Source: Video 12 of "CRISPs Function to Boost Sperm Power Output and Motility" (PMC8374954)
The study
The authors film sperm from wild type mice and mice lacking Crisp1, Crisp2, Crisp4 or both Crisp1 and Crisp4, trace the tail in every frame, and measure beat shape, frequency, amplitude and power.

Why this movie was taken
It belongs to a test of adding purified protein back to sperm in vitro. The sperm is from a Crisp4 knock out mouse, collected from the cauda epididymis and exposed to 1 µM recombinant mouse CRISP4 in TYH medium. The head is tethered to the glass slide; the tail is free to beat. Imaging is label-free dark-field (20x objective, 25°C), so brightness is scattered light, not a marker. Single panel, no printed clock or scale bar. Stated acquisition is 400 frames per second, but about half of the file's 1000 frames appear to be repeats, so the true frame interval is unsure. Stated scale is 0.325 µm per pixel (field 166.4 µm wide); mouse sperm are about 110 µm long.

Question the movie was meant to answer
How does the tail of a Crisp4 knock out sperm beat after exposure to recombinant CRISP4?

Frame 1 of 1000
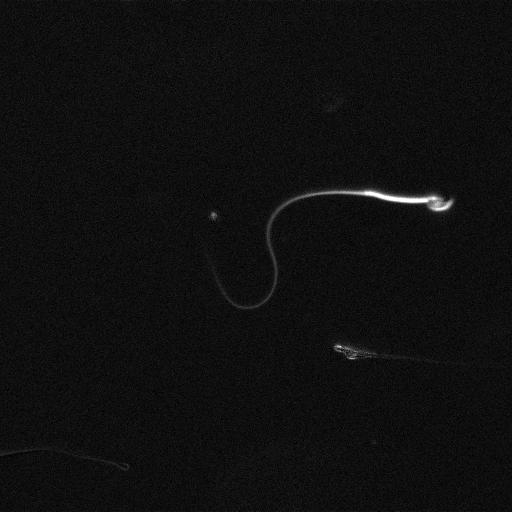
The system is one mouse sperm, a cell that turns ATP into a travelling wave. Dynein arms on the axoneme's nine outer doublets slide neighbouring microtubules, and because the doublets are linked and anchored at the tail base, sliding becomes bending. Activity that alternates between opposing sides sends bends toward the tip, while outer dense fibres and, in the principal piece, the fibrous sheath stiffen the tail. Ca2+, cAMP/PKA and pH tune the waveform.

CRISP4 is secreted by the epididymis and associates with maturing sperm; in other work, CRISP proteins modulate ion channels. These sperm matured without it, so the experiment asks how the tail beats once recombinant protein is supplied, though this cell alone cannot show rescue without an untreated knockout and wild type.

The hooked head is the tethered end. The mitochondria-packed midpiece, about 20 µm long, scatters strongly and is only gently curved. Past the annulus, where scattering drops, the thinner principal piece carries two opposite bends: a broad one nearer the midpiece and a tighter one farther out. That shape fits an active axoneme caught mid-wave, with bending concentrated beyond the stiff midpiece, but a single frame cannot exclude a stationary curved tail or give frequency or power.

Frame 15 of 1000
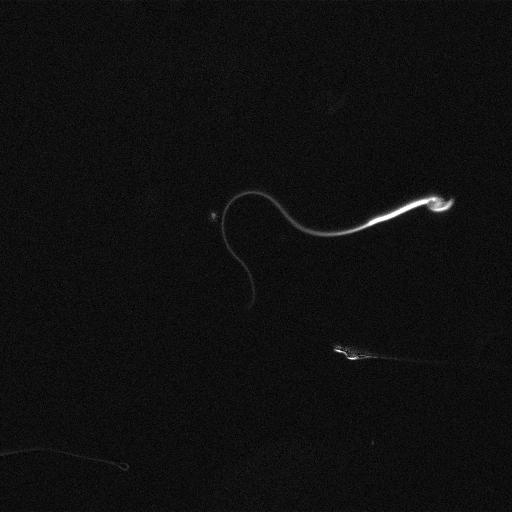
The axoneme is actively beating, which rules out the stationary curved tail left open earlier. The broad bend travels roughly 14 µm tipward along the principal piece and tightens, while the opposite bend ahead of it runs into the end piece and has almost left the tail. Behind them, the gentle midpiece curvature proves to be the start of the next reverse bend, which deepens and moves past the annulus.

The midpiece swings across about 29° while the head stays put. It does not only pivot at the neck: its own reverse curve of nearly 20° unbends to almost straight, so its axoneme flexes despite the mitochondrial sheath and thick outer dense fibres. Dyneins on one side of the axoneme are probably dominating proximally, with the opposing set still driving the older bend farther out. A slight opposite curve near the neck may mark the next switch.

A neighbouring sperm lies still, so fluid drift is unlikely to drive this. The knockout cell thus propagates bends with CRISP4 present, but less than a full cycle cannot give frequency or show that the protein is responsible.

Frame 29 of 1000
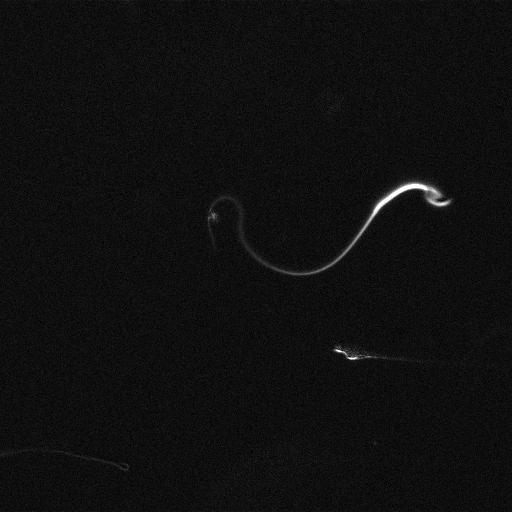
The sperm is starting its next bend at the tail base. The midpiece arches just behind the neck, opposite to the principal-piece bend ahead of it, probably because dynein dominance has switched sides here. This supports the switch suggested earlier: the midpiece goes from almost straight to bent by about 50°, while its overall direction hardly changes. The tethered head also rocks, so some of the base torque turns the head.

The principal-piece bend enlarges and its crest moves roughly 15 µm tipward, while the bend ahead tightens near the tip, where the tapering tail is more flexible. The oldest bend has run off the end. The basal arch and the near-tip bend curve the same way, so the tail now holds about one wavelength.

The build-up of the arch slows in the later frames, as expected near a stroke reversal, though repeated frames could distort that timing. Bend initiation and propagation both work here, but CRISP4's contribution remains untested.

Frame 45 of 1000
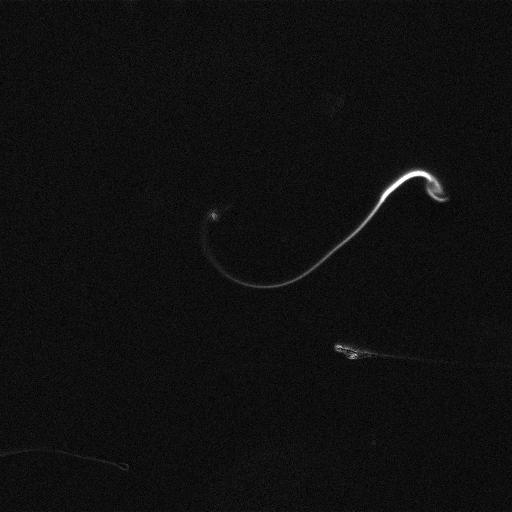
The sperm is building its basal bend faster than it passes it on. The midpiece arch tightens behind the neck, but its crest stays short of the annulus, so dyneins on one side probably still dominate there and work against the stiff outer dense fibres. The head turns by roughly 25–30° about its front part, so the tether acts as a partial hinge and some of the bending moment rotates the head instead of curving the tail.

Farther out, the older wave keeps moving: the principal-piece crest advances about 11–12 µm and the bend broadens, while the tight near-tip bend uncurls and runs off the end. The tail is thus down to two main opposing bends, less than the full wavelength noted before. Part of the proximal principal piece straightens behind the departing crest, which may mark sliding reversing there ahead of the next bend. A lasting midpiece arch cannot yet be excluded, because its release has not been seen.

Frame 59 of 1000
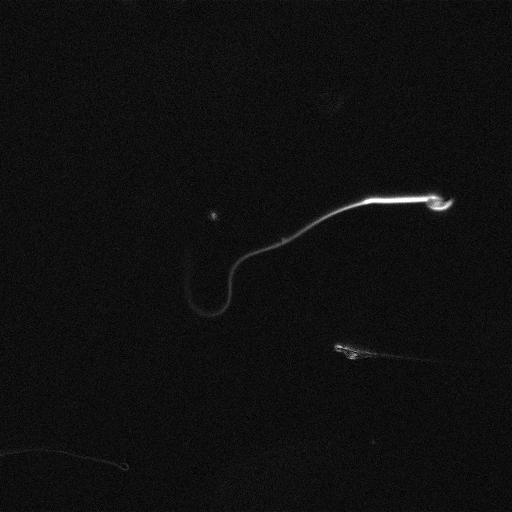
The sperm releases its basal arch, so the lasting midpiece arch left open earlier is excluded. The arch holds while a new pair of opposing bends forms beyond the annulus, then unbends as its curvature shifts into the proximal principal piece. The midpiece ends almost straight and the head rocks back, so elastic recoil of the outer dense fibres probably assists a change in dynein activity.

The new pair arises within the segment that had straightened, so not every bend here is handed on from the midpiece. Local sliding reversal could start it. It could also be a passive counterbend: in other sperm, linked doublets carry shear from a forced basal bend into an opposite curve farther out.

Both new bends travel tipward, while the older bend advances about 20 µm and tightens into a U, probably because the tapering tail is more flexible. Four alternating bends now replace two, so wavelength varies within this beat. Whether CRISP4 contributes needs the untreated knockout.

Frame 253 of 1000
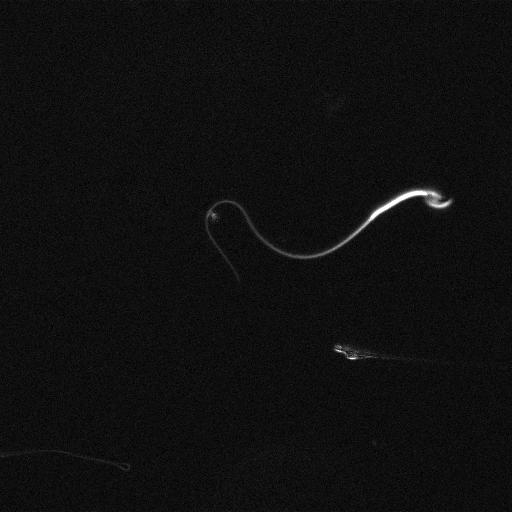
The sperm is still running the same oscillation several beats later, so its ATP supply and dynein switching are holding up. The basal arch builds over about 22–25 frames, then unbends in about 12–14 as the head rocks back, like stored elastic strain let go once dynein activity switches sides.

The released bend passes beyond the annulus and nears the tip a little over half a cycle later, tightening as the tail tapers. A weaker reverse bend starts in the midpiece, crosses the annulus and grows into the broad principal-piece bend. The extra pair of opposing bends described earlier runs out at the tip by about frame 85, and none forms in the three beats that follow, so it was an occasional event. Here the strong bend is handed on from the midpiece.

The midpiece bends far more one way, about 60° away from the head hook against 20–25° toward it. Such bias can reflect Ca2+ signalling in other mouse sperm (PMC3854790), but tethering could also cause it. A beat takes roughly 55 file frames, about 7 Hz at face value; 15 Hz, if half the frames are discarded as repeats, would be twice the values reported for companion cells. CRISP4's part remains open.

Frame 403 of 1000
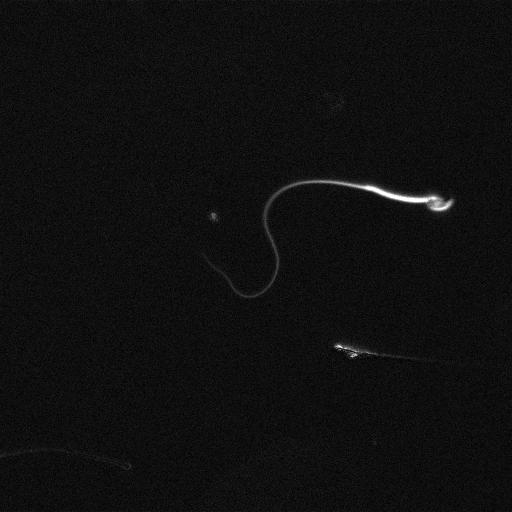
The sperm holds a stable beat rather than shifting to another motility mode, with cycles of about 52–62 file frames. ATP supply and dynein control therefore keep pace, and CRISP4 exposure causes no visible change of mode here, though an effect established before filming would look the same.

The strong bend again loads in the midpiece over roughly 22–29 frames, then passes beyond the annulus in about 12–16 as the midpiece straightens and the head rocks back. A weak reverse curve follows in the midpiece, crosses the annulus and grows into the broad principal-piece bend. No extra pair of bends forms beyond the annulus while the arch is held, so every main bend in these beats is handed on from the base.

Fewer, broader bends occupy the tail while the arch loads. Both bend directions thus propagate from the base, but one remains stronger there. That bias lasts across beats, so a fixed cause such as intrinsic axonemal asymmetry, sustained Ca2+ or the tether is likelier than a brief signal.

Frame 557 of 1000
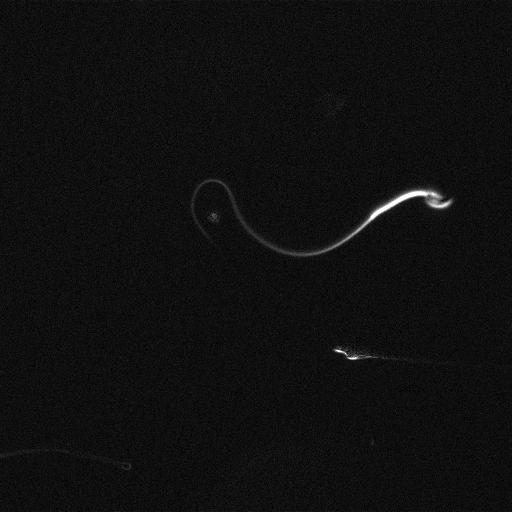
The sperm repeats the same waveform two beats later, but its pace may be easing. The tail shape seen at frame 403 returns almost exactly at frame 528, so a beat now takes about 62 file frames instead of the roughly 55 estimated earlier. Falling ATP or slower dynein switching could explain this, but so could uneven frame repeats. Bend size and propagation hold up, so there is no clear loss of power.

The midpiece arch and the opposite principal-piece bend grow together during loading. Because the doublets are held at the base, sliding that makes one bend can be partly taken up by its opposite, so the pair probably limits sliding farther out. Once the arch is released, it moves past the annulus within 10–15 frames.

At the tip, the tight hook uncurls and the end whips over within about 10 frames, probably because this thinnest region has little elastic resistance. The basal bias persists; CRISP4's role remains untested.

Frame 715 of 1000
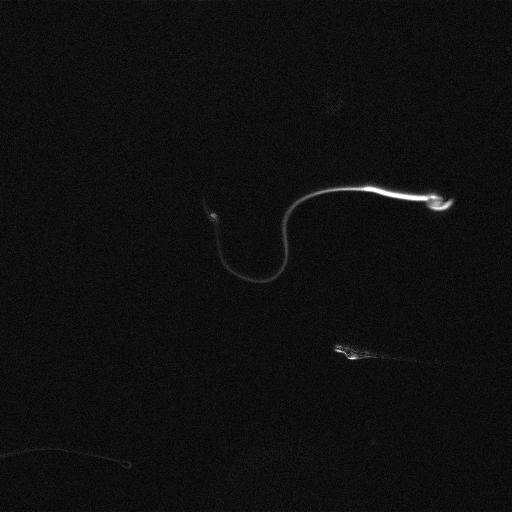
The sperm keeps its beat without progressive loss of pace, which argues against the falling ATP or slowing dynein switching raised earlier. A slow beat of about 70 file frames, released near frame 589, is followed by beats of about 62 and 58, so the easing at frame 557 now looks more like beat-to-beat variation or uneven frame repeats.

The bending of the axoneme also looks little changed: the midpiece arch still reaches 53–62°. It builds over roughly 20–30 frames, then unbends past the annulus within about 11–19 as the head rocks back. The head rocks farthest in the two arches that are held longest and clearly less in the shorter arch near frame 701, so time spent loading, rather than arch depth, seems to set how far the tether yields. The shallow reverse curve in the midpiece passes into the principal piece and grows there, supporting base-to-tip propagation in both directions. Its weaker start again shows the lasting basal bias.

The distal tail dims in some phases, probably because it leaves focus or blurs as it whips, so the beat may not be fully planar and tip power is uncertain. Stable beating with CRISP4 present still does not show that CRISP4 causes it.

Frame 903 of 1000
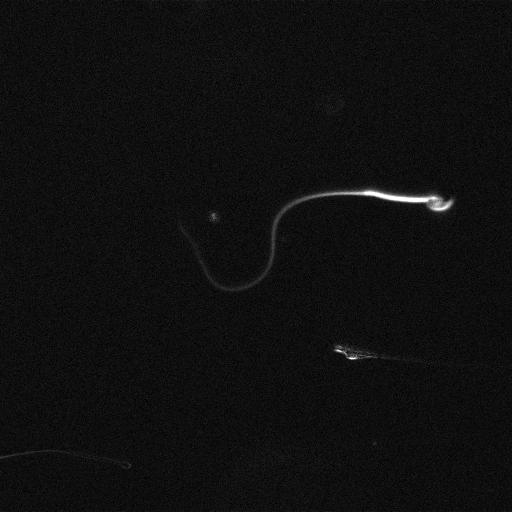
The sperm is still in the same beating mode near the end of the film, with dynein switching and wave propagation intact, but its pace is not constant. Frame 903 resembles frame 715 three beats later, an average of about 63 file frames, yet successive releases past the annulus come about 64, 68 and 56 frames apart: frame 903 already lies just beyond one full cycle after frame 845. The beat averages near 6.4 Hz at face value, and the spread suggests that the time to dynein reversal varies from beat to beat, though uneven repeats could add to it.

The arch that peaks near frame 831 loads for over 25 frames and the next for about 17; each unbends within another 13. The preceding arch, near frame 755, stays high for longer and rocks the head farther. The shallow reverse curve again strengthens only beyond the annulus. The head returns to the same place and angle, so the tether has not visibly loosened and could still contribute to the basal bias.

The neighbouring sperm stays motionless in the same medium, so exposure to CRISP4 does not guarantee beating; that cell may be dead. Whether this beat is rescued remains untested here.

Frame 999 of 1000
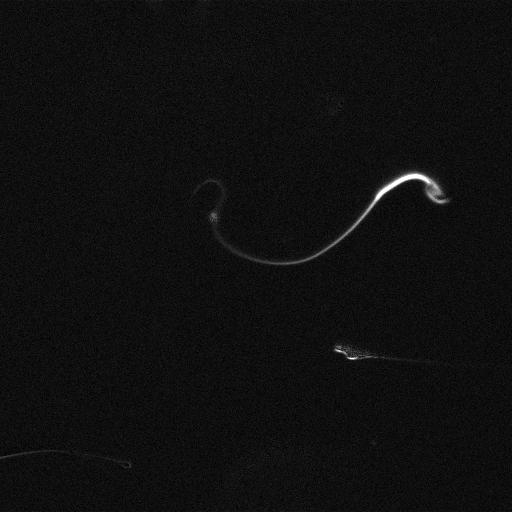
The sperm ends the film loading another basal arch, its beat unchanged, so dynein switching and ATP supply hold to the last frame. The tail at frame 963 is just past the phase seen at frame 903, and frame 999 repeats the phase at 941. These beats therefore last about 58 file frames, shorter than the slow beats before them; this could be ordinary variation or uneven repeats.

The arch peaks around frame 948 and clears the annulus by 963. It then tightens into the hook near the tip by 985–992, nearly half a beat later. The shallow reverse curve fills the midpiece at 970 and has crossed the annulus when the neck re-arches at 985. This overlap suggests that the basal dyneins switch while earlier bends are still travelling.

This CRISP4-exposed knockout cell thus beats regularly, base to tip, with a persistent basal bias. Whether CRISP4 changed frequency, shape or power requires untreated knockout and wild-type populations.

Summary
A tethered sperm turns ATP into tail waves: axonemal dyneins slide doublets, and basal anchoring converts sliding into bends. Sixteen midpiece arches peak between frames 47 and 947, averaging about 60 file frames per beat, or 6.7 Hz at face value. Halving the frames would give about 13 Hz, far above the 4.7–7.7 Hz stated for companion cells, so the lower value is likelier.

In each cycle the midpiece arches by 53–64° away from the hook, as at frames 45 and 999, and the head rocks. The arch releases past the annulus, leaving a shallow reverse curve (frames 1 and 715) that grows in the principal piece. Both bends tighten toward the tip, probably as stiffness falls.

Beats average about 55 frames up to frame 333, about 64 from 333 to 841, and about 57 after that. Pace therefore varies without progressive decline, though uneven repeats could contribute. ATP supply and dynein switching last throughout. Once only, around frames 45–85, an extra pair of opposing bends forms beyond the annulus while the arch is still held.

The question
This CRISP4-exposed knockout sperm beats regularly from base to tip, with a strong midpiece bend away from the hook and a reverse bend of only 10–33°. The tail sweeps about 18 µm at the annulus and 43 µm near the tip. Frames 1, 45, 253, 715 and 999 show the waveform phases. The movie answers the descriptive question clearly for waveform and amplitude, less firmly for frequency, and power needs a hydrodynamic calculation. It does not show whether CRISP4 altered or rescued the beat. A companion untreated Crisp4 knockout cell also sends bends from base to tip, so propagation alone is no sign of rescue. Its stated frequency is 4.7 Hz, against 7.1 Hz for a wild type; this cell's face value lies between them, nearer the wild type, but single cells cannot represent populations.

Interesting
First, the basal arch persistently favours the side away from the hook. In other mouse sperm, anti-hook bending has been linked to Ca2+ release from stores and pro-hook bending to CatSper entry (PMC3854790); intrinsic asymmetry or the tether could also explain it. The bias is clear, its cause is not. Imaging Ca2+ in free and tethered cells, with and without CRISP4, would test this.

Second, the arch loads more slowly than it releases, typically over 20–30 frames against 11–16. The outer dense fibres may store elastic energy until dynein activity switches. I am confident of the asymmetry, less so of the mechanism. Measuring curvature in repeat-free recordings, at varied viscosity and in sperm with altered fibre stiffness, would help.

Third, head rocking varies between beats: peaks near frames 45, 449, 580, 643 and 763 are larger than those near 107, 325, 703 and 889. Larger rocking goes with arches held longer and with a longer wait to the next arch, but not with a deeper midpiece bend. A delayed dynein reversal would give the base torque more time to turn the head; the tether's give could also contribute. The link rests on one cell; test it across many sperm and firmer tethers.

